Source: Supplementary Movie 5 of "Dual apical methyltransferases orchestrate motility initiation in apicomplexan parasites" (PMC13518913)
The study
The authors study PCKMT, a predicted lysine methyltransferase at the apical end of the parasite Toxoplasma gondii, by deleting its gene on demand and examining the parasite's cycle inside human fibroblasts.

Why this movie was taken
To compare egress (parasites leaving the host cell) with and without PCKMT. Two panels play side by side, both the loxPpckmt-Halo/CbEm line: left, -Rapa (no rapamycin, PCKMT present); right, +Rapa (rapamycin started 54 h earlier to delete pckmt). Yellow is Chromobody-emerald (CbEm), which binds F-actin; magenta is SAG1ΔGPI-dsRed, which marks the space of the parasitophorous vacuole, the compartment holding the parasites. The Halo tag on PCKMT has no colour assigned in the label. Egress was triggered with 4 µM calcium ionophore A23187; when it was added relative to 00:00 is not stated. Live widefield imaging, 100x oil objective. Clock 00:00 to 08:38, probably min:s; playback 5 fps. Scale bars 5 µm.

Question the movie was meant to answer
After ionophore, what happens to the parasites, the F-actin signal and the vacuole marker, and does this differ between the two panels?

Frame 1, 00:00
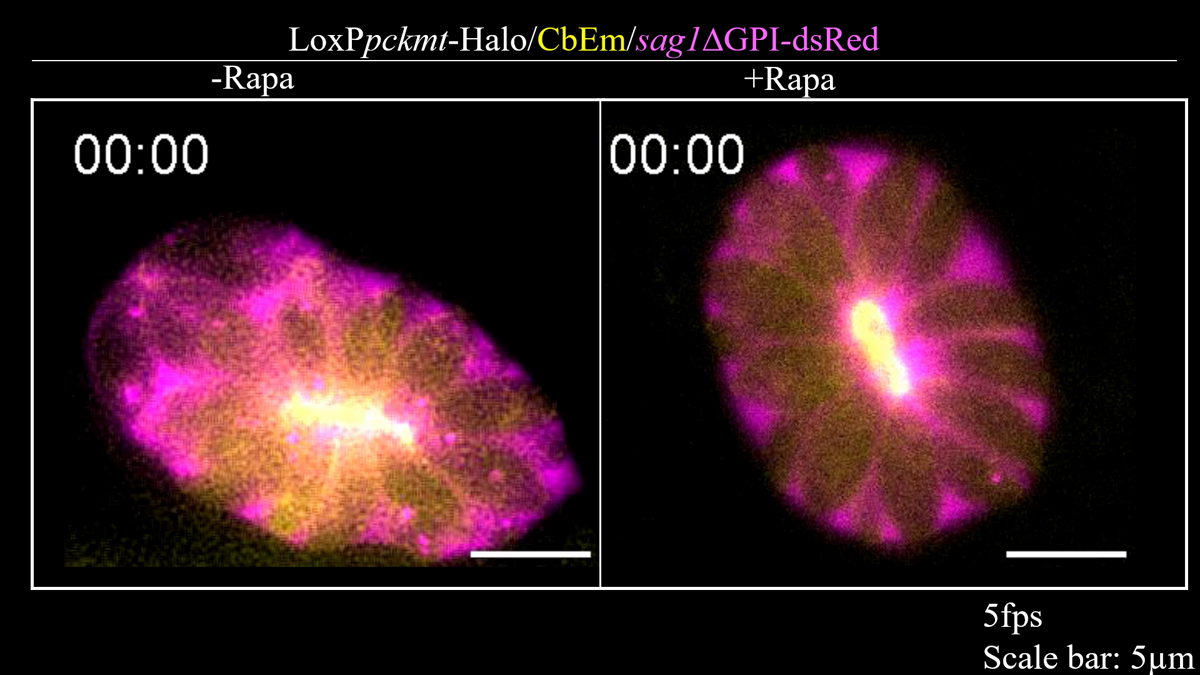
*Toxoplasma* tachyzoites divide inside a parasitophorous vacuole and normally stay joined at their basal ends through a residual body, where an F-actin network links them. From other work, a calcium rise triggers egress: micronemes secrete adhesins and a perforin-like protein that helps permeabilise the vacuole membrane, the conoid extends, and apical formin builds the actin that drives gliding out through the host cell. PCKMT sits at that apical end, so the experiment asks which of these steps, if any, fails without it.

At 00:00 neither vacuole has visibly begun egress. SAG1ΔGPI-dsRed still fills the spaces between parasites and the wedges at the vacuole edge, so the membrane is holding its contents. Chromobody-emerald is concentrated in an elongated central hub, with weaker signal in the parasite bodies, consistent with actin in the residual body. The +Rapa parasites radiate from this hub as a regular rosette, their apical ends presumably facing outward, so this vacuole assembled its shared actin centre despite rapamycin treatment; deletion itself is not visible here. The -Rapa vacuole is less symmetrical, with a thin actin-positive strand leaving the hub, but part of it looks out of focus, so I would not read that as a PCKMT effect.

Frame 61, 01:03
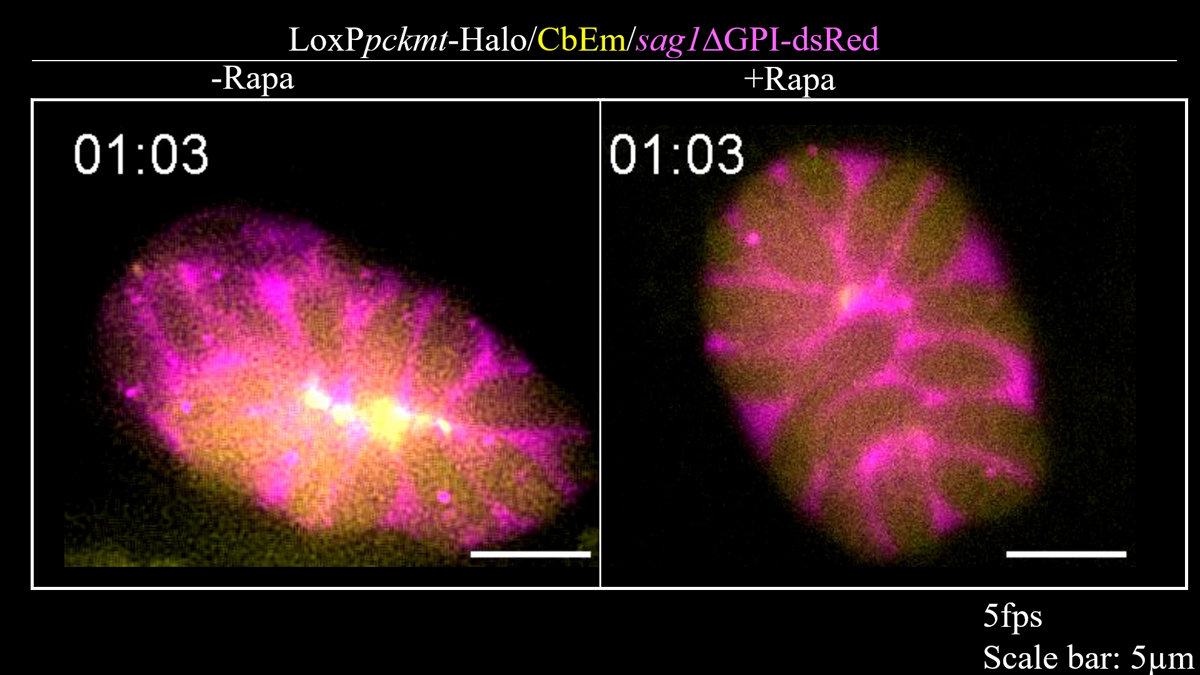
The +Rapa parasites have dismantled most of their shared actin hub, so loss of PCKMT, if deletion worked here, does not prevent this early response. Between 00:07 and 00:21 the Chromobody-emerald bar shrinks to a small round focus, which then fades. As it goes, signal in the parasite bodies rises by about a quarter to a third, even several micrometres from the hub, while the vacuole total stays level. Filaments are therefore probably disassembling and freeing chromobody into the cytosol, rather than drifting out of focus. In other work, A23187 collapses this network within 10-60 s, before egress [PMC5375643].

As the hub goes, parasites in one half of this vacuole lose their radial order, and some bend and move into the former centre. Probably untethering lets them shift, through early motility or simple relaxation of packing. SAG1ΔGPI-dsRed still outlines them, so the vacuole has not visibly leaked.

The -Rapa hub also dims and fragments: its brightest area falls from about 9 µm² to under 1 µm² by 00:35-00:42. It then recovers to about 7 µm² by 01:03 as a compact main focus with smaller ones beside it, while the parasites stay largely in place. Body signal rises and falls in the opposite sense and parasite outlines sharpen only slightly, so some actin is probably gathering again at the residual body. A small refocus could add to this, and one vacuole cannot make it a PCKMT-dependent difference.

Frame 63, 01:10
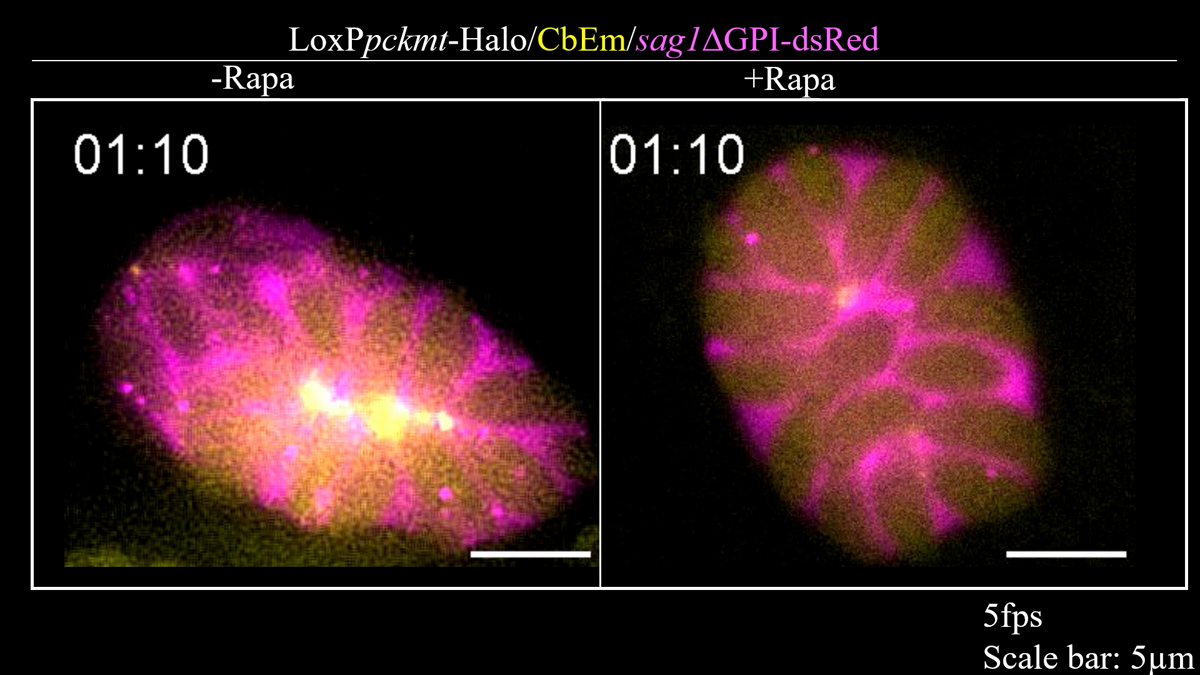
The -Rapa vacuole keeps its parasites gathered around a persistent actin-rich centre, with no visible start of egress. Within this one step, the Chromobody-emerald foci at either end of the central row brighten, and the one toward the rounder end of the vacuole also broadens, while the main focus and the surrounding parasites barely move. This continues the recovery of the hub seen since 00:42, with the vacuole's total signal steady, so actin is probably still collecting into clumps. Residual-body structures drifting slightly in depth would look similar, so this is not clear evidence of new polymerisation. SAG1ΔGPI-dsRed is modestly enriched at the two end foci but not at the main one, suggesting that vacuole-space material lies in or around parts of the remnant.

The +Rapa parasites hold their rearranged packing almost unchanged. A weak actin-positive focus persists where one group still converges, so hub breakdown is extensive but not complete. Both vacuoles retain SAG1ΔGPI-dsRed between parasites. In +Rapa it dips by about 5% in this step, which may be the first trace of leakage, but neither membrane has visibly opened. The hubs now differ, but one vacuole per condition cannot tie that to PCKMT.

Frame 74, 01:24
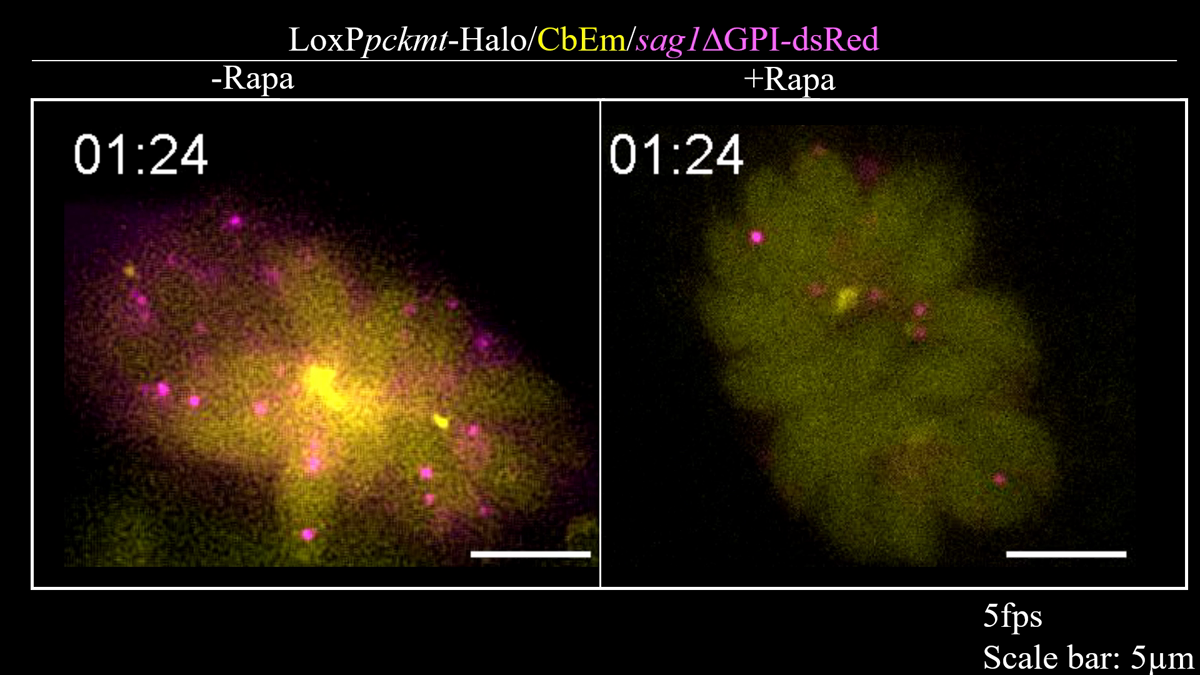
Both vacuoles have become leaky, so the calcium-triggered step that opens the vacuole membrane still works in the +Rapa parasites. SAG1ΔGPI-dsRed drains abruptly from the +Rapa vacuole, about four fifths of it by 01:17 and nearly all by 01:24. The -Rapa vacuole loses about a tenth by 01:17 and most of the rest by 01:24, when a haze spreads beyond its old edge, presumably into the host cytosol. No such haze is detectable around the +Rapa vacuole, perhaps because it dispersed between frames. Chromobody-emerald in the bodies hardly changes and bright dsRed puncta remain, which argues against bleaching, focus loss or parasite lysis. The puncta are probably dense granules, which carry SAG1ΔGPI before secretion [PMC7255593]. In other work, perforin-like protein 1 from micronemes is needed to lyse this membrane [PMC7522308], so microneme secretion is probably intact without PCKMT. One vacuole each makes the few seconds' difference uninformative.

What follows already differs. The -Rapa group loosens, and one parasite body now projects past the former boundary, probably starting to move out, while the central actin foci rearrange into one main clump and a smaller, separate one. The +Rapa outline becomes scalloped as the vacuole stops constraining it, but the parasites stay packed around their small actin remnant, with no visible exit yet.

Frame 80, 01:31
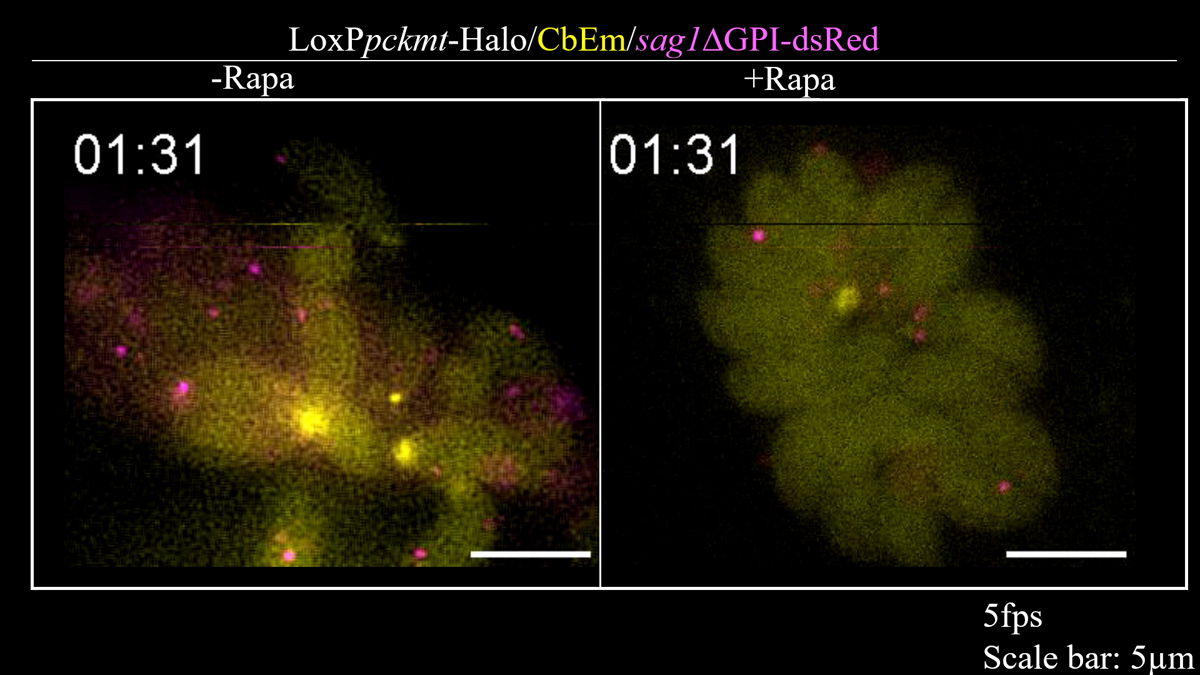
The -Rapa parasites are now leaving, about 7 s after their vacuole leaked, so motility has followed permeabilisation closely. Elongated bodies extend several micrometres past the former vacuole edge on one side, and others spread toward the opposite side, leaving gaps in the cluster. Movement that far in one step, in divergent directions, fits active gliding driven by actin and myosin better than drift or passive loosening. The central Chromobody-emerald signal is now a main clump plus two smaller foci: departing parasites are probably pulling apart the residual-body network, although some foci could be actin gathered at parasite basal ends, as other studies describe during gliding.

The +Rapa parasites have not followed. Their outlines, actin remnant and dsRed puncta stay almost in place in the already leaky vacuole. If deletion worked, the block lies after membrane permeabilisation, probably in switching on motility; loss of the apical methyltransferase AKMT is known to cause a similar defect. A longer delay remains possible.

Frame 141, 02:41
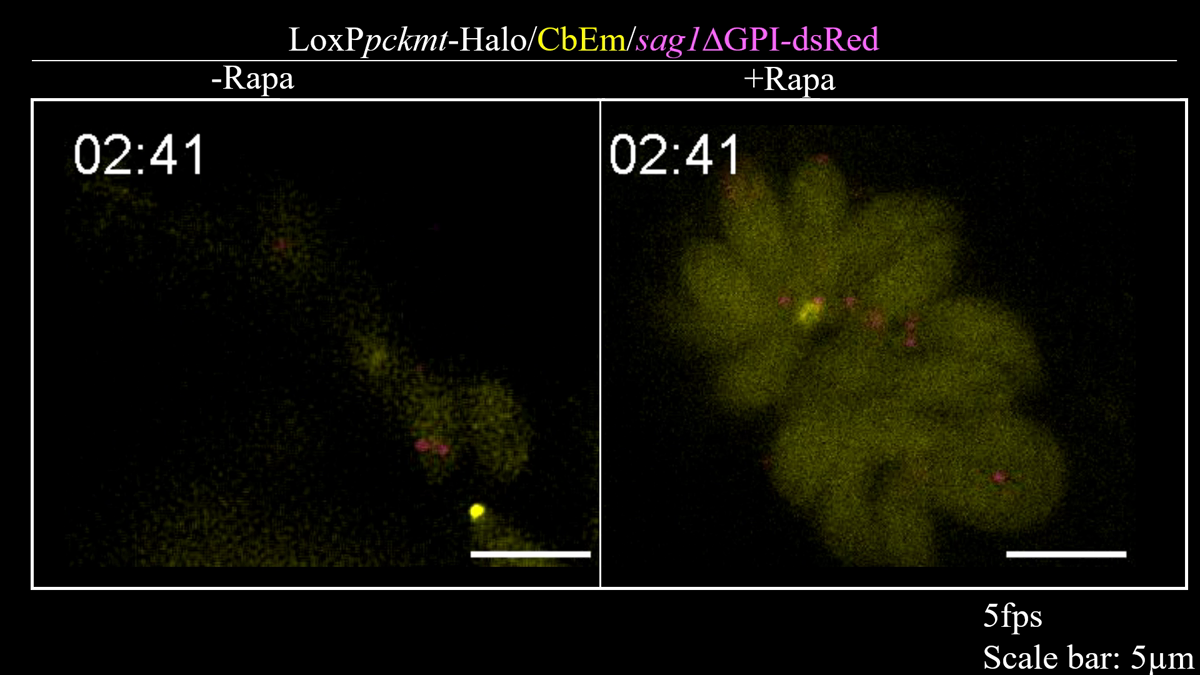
The -Rapa parasites have largely completed egress. Their combined footprint falls from about 190 µm² at 01:31 to 76 µm² by 02:06 and 25 µm² by 02:41, so most leave in the first half minute and stragglers follow more slowly. Only a few faint ones remain along one flank of the old vacuole, some probably out of focus. The residual dsRed haze also disperses. The central actin clump breaks up, and compact Chromobody-emerald foci now sit at the ends of individual parasites. Where orientation is readable, the focus lies at the end facing the old centre, favouring the basal actin accumulation described in egressing parasites [PMC5375643, PMC6372287], although carried-off residual-body fragments could look similar.

The +Rapa parasites remain together more than a minute after their vacuole leaked, and their footprint does not shrink, making a brief delay less likely. They are not wholly inert. From about 01:45 one group gradually splays into clearer petals, and by 02:41 it has carried its actin focus about 2 µm away from the other group, which shifts less than 0.5 µm. This could reflect weak motility or passive loosening, but no parasite leaves. If deletion worked, PCKMT is probably needed for productive motility after membrane permeabilisation.

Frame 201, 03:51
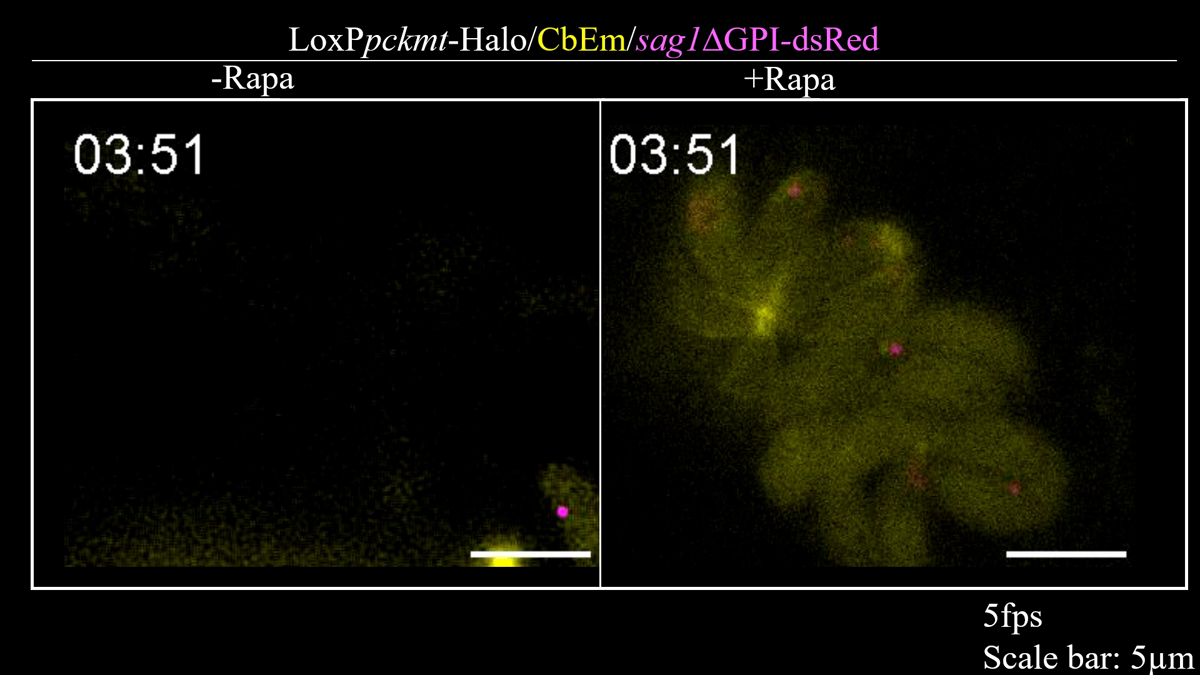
The +Rapa parasites are rebuilding or rearranging actin inside their leaky vacuole, yet none leaves more than two minutes after permeabilisation. From 02:55-03:02 their compact Chromobody-emerald remnant becomes a star-like hub, its bright area roughly doubling to tripling by 03:16, with fine strands running between or along the surrounding parasites. Meanwhile this group creeps a further 1.6 µm away from its neighbours, stopping by about 03:44, at only about 0.03 µm/s. Weak motility could be stretching the residual network; new polymerisation or a focus change is also possible. One parasite gains signal at its outer end from about 03:16, strongest at 03:51. If that end is apical, actin may be accumulating there without rearward transport, as it does apically in parasites lacking myosin A [PMC6372287], but its polarity is not clear. The lower parasites barely move, so any defect looks more like failed gliding than absent actin assembly.

The last -Rapa stragglers continue to disperse. One keeps an intense actin focus at the end facing the old centre, supporting basal accumulation, though it moves little between 03:02 and 03:23 before leaving that position by 03:37. Such a focus therefore does not by itself mean continuous gliding.

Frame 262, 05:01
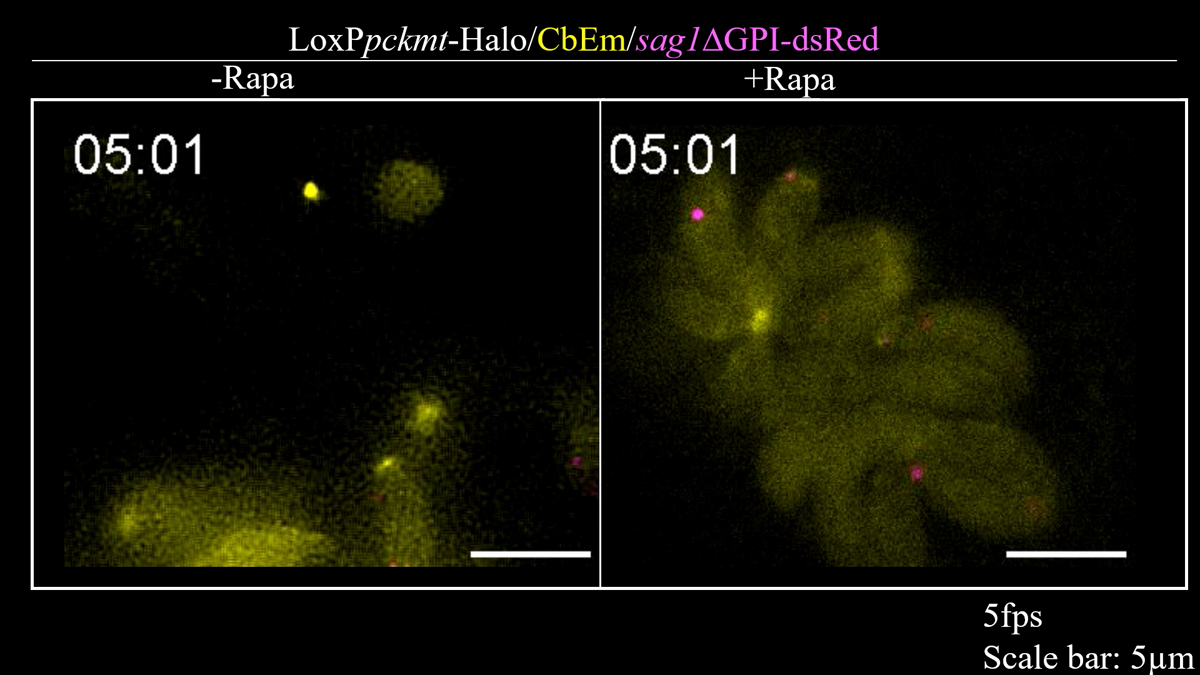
Free parasites in the -Rapa field are still gliding minutes after egress, although those re-entering here could come from this vacuole or a neighbouring one. At 04:19 one faint body crosses the empty site with a bright Chromobody-emerald focus at one end. The same pair lies 4.4 µm farther on at 04:26, with the body still leading, and the focus another 6.3 µm away at 04:33. That is about 0.6-0.9 µm/s with actin trailing, strengthening the case for basal accumulation. The focus then slows abruptly with no body visible, so its parasite is either out of focus or has shed the actin. Another parasite keeps an actin cap at one end while moving little. The large disc that sharpens to a point is probably a focus entering the focal plane, not actin condensing.

The +Rapa parasites remain in place over 3.5 minutes after leakage, and the slow creep of their upper group has stopped. Their star-like hub is widest around 04:26 and then shrinks back toward a compact focus. Signal at one parasite's outer end flickers but is still present at 05:01, and a narrow neighbour shows it briefly at 04:33, so outer-end accumulation recurs rather than being sustained. A second short actin streak forms among the lower parasites by 04:54.

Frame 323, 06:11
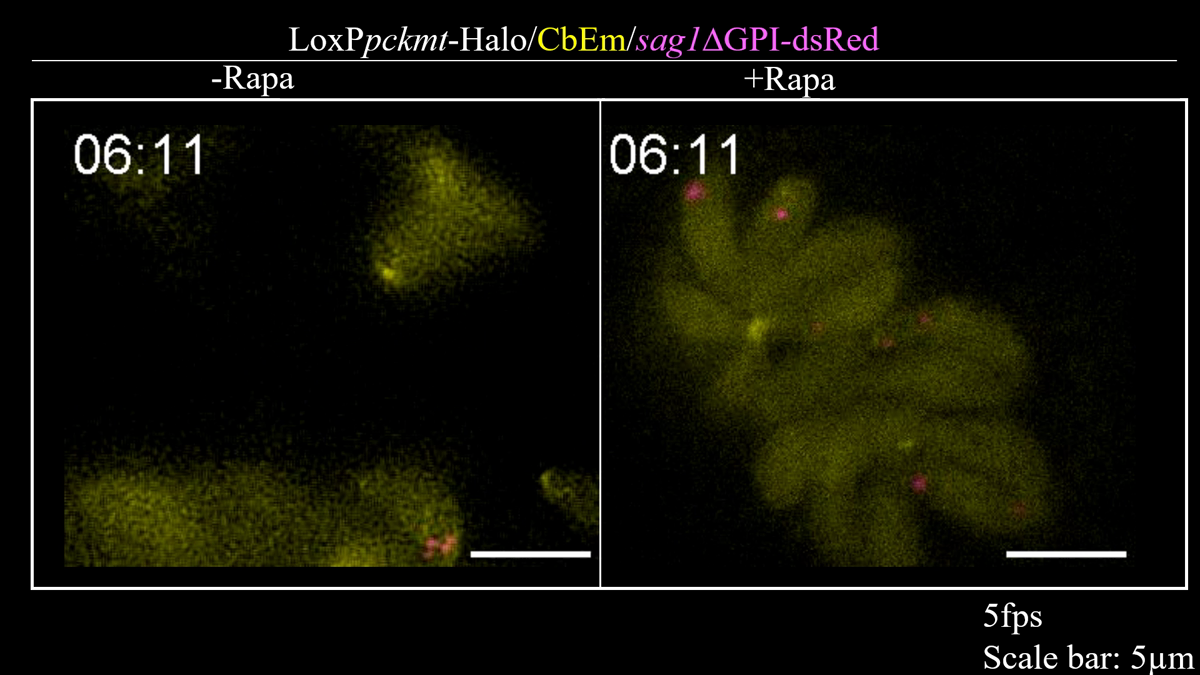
The -Rapa field is quietening: the visible parasites shift until about 05:43, then hold position to 06:11 as most of their Chromobody-emerald foci weaken. The actin focus that lacks a visible parasite creeps about 4 µm by 05:36, at no more than 0.2 µm/s, and stops. Two out-of-focus parasites come in beside it, one from the field edge and one from the other side. At 05:36 the nearest body still lies about 2 µm away, and only by 05:43 does their merged blur reach the focus. Contact with these newcomers therefore says little about where the actin came from. It could be shed material being dragged, or belong to a parasite far out of focus. A parasite entering at the field edge shows an intense actin cap at 05:22 that then dims while its body barely moves. Basal actin may relax when gliding pauses, but focal drift could also dim it.

The +Rapa parasites still have not left, nearly five minutes after leakage. Their hub becomes compact again, a narrow parasite shows actin at its outer end around 05:15-05:22, and the streak among the lower parasites peaks at 05:22, so actin remains dynamic. dsRed puncta in two parasites shift by 1-2 µm in opposite directions. That fits dense granule transport, which depends on actin and myosin F [PMC7255593], so the parasites are probably alive and the defect looks specific to gliding.

